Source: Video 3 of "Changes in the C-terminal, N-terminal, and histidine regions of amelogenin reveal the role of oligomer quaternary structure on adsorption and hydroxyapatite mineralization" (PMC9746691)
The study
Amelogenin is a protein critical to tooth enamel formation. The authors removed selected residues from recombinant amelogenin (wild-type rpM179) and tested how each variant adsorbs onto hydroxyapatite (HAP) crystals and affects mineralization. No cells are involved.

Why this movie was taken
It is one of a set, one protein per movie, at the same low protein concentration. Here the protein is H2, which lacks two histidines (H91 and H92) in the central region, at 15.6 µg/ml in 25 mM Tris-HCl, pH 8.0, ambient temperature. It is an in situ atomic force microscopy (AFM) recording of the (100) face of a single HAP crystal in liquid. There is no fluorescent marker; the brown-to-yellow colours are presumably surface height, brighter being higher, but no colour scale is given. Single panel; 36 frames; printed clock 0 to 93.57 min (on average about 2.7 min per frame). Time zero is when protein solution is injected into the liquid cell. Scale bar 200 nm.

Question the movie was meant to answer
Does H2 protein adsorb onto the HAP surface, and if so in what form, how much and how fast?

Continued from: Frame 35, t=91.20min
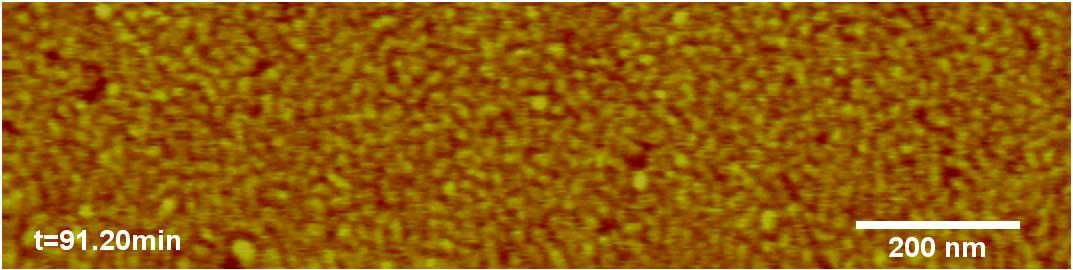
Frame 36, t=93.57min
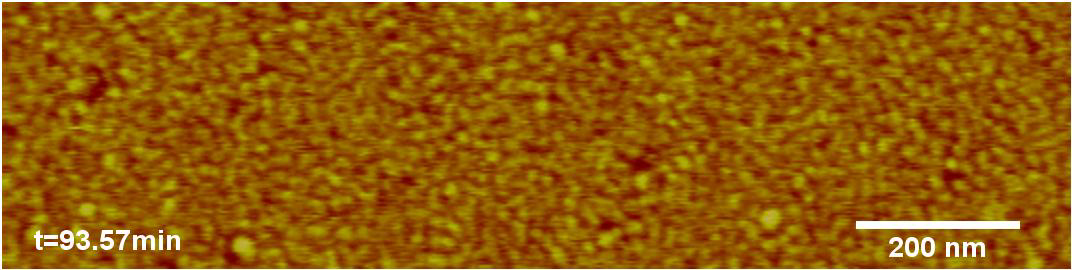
H2's layer ends the movie at its plateau, just under 90% apparent coverage, with only small local changes. The far-left void keeps its place but loses some of its upper outline, and the pit at the strip's left edge persists, so that opening lasted more than one scan. The mid-strip vacancy shrinks slightly as the particle beneath it becomes less prominent. Particles above the clock label and left of the scale bar, both in place since injection, stand out more, perhaps from loosely held H2 or different tip contact.

Taken together, H2 binds the (100) face readily, as oligomer-sized particles that cover about 70% of it within 15 minutes, then load slowly into a single, nearly complete layer of roughly 2,000 particles per square micrometre. About half of the lasting empty space lies over low strands seen at injection, which probably hinder binding. The fine pattern also drifts apart over tens of minutes, so the settled layer still seems to rearrange, with tip nudging possible. H91 and H92 are thus not required for adsorption. In the same study's wild-type movie at this concentration, particles are still sparse after 15 minutes and scattered after 95, so on these crystals H2 loads faster and more densely.

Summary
H2 meets bare hydroxyapatite at injection and binds as discrete particles about 15–25 nm wide (tip-broadened), probably small oligomers. At 0 min the (100) face holds only scattered particles and low strands. Apparent coverage, taken at half particle height, reaches about 30% by 3.33 min, 55% by 8.60 min and 70% by 14.15 min. Loading slows sharply after about 11 min as free mineral runs out, passing 80% by about 22 min and creeping to 85–90% from about 41 to 93.57 min. New particles land mainly on open mineral rather than on bound protein, so a single crowded layer forms, with roughly 2,000 particles per square micrometre.

Vacancies are not mainly chance packing defects. After a common drift shift, the far-left, slanted, mid-strip, lower-edge and scale-bar gaps lie where low strands sat at 0 min, and about half of the lasting empty area falls on strand footprints that take up about a sixth of the face. Those strands probably hinder binding.

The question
H2 does adsorb, and the movie shows this clearly: the nearly bare face at 0 min is densely covered by 14.15 min. The form is a single layer of small, fairly even particles, with no second layer through 93.57 min. Most binding happens in the first 11–15 minutes, followed by slow filling.

The same study's wild-type movie at this concentration looks very different: about 4% coverage at 15 min, and still scattered particles with bare mineral between them at 95 and 245 min. On these crystals, losing H91 and H92 goes with faster and denser loading. The variant lacking other histidines (H3) also stays sparse, so the effect is not a simple result of losing histidine. This rests on one crystal per protein, so crystal surface or injection differences could contribute.

The answer is only partial on amount and form, because tip broadening inflates coverage and, without a height scale, oligomer size and protein mass stay unknown.

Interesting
1. Strands present before adsorption mark where protein later fills poorly. The overlap beats every randomly shifted placement from 5.68 min through much of the movie, and weakens by the end as the gaps fill. The cause is open: residue masking calcium or phosphate sites, or altered mineral. Test: repeat on recleaned crystals.

2. Most lasting tall particles predate the H2 layer. Nine of the eleven brightest particles at 0 min, including those beside the upper-left hole, the clock label and the scale bar, match tall particles that persist in the later layer. One, below the mid-strip hole, is missing from about 33 to 51 min and then reappears. They may be residue or earliest-bound protein. Test: image in buffer before injection and measure heights.

3. The settled layer keeps changing while its coverage barely does. Successive scans resemble each other only moderately (pattern correlation about 0.6), and this falls to about a quarter over nearly an hour, including in areas without deep vacancies. Bound H2 therefore seems to shift or exchange throughout, not just at gap edges. Confidence is moderate, since the tip may contribute. Test: vary force and scan interval, compare a previously unscanned area, flush with buffer, and follow exchange using labelled H2.

4. At 125 µg/ml, the study's H2 movie covers the face within about 4 min and then grows tall worm-like aggregates over it. The lack of a second layer here is therefore a matter of concentration, not an inability of bound H2 to be built upon.

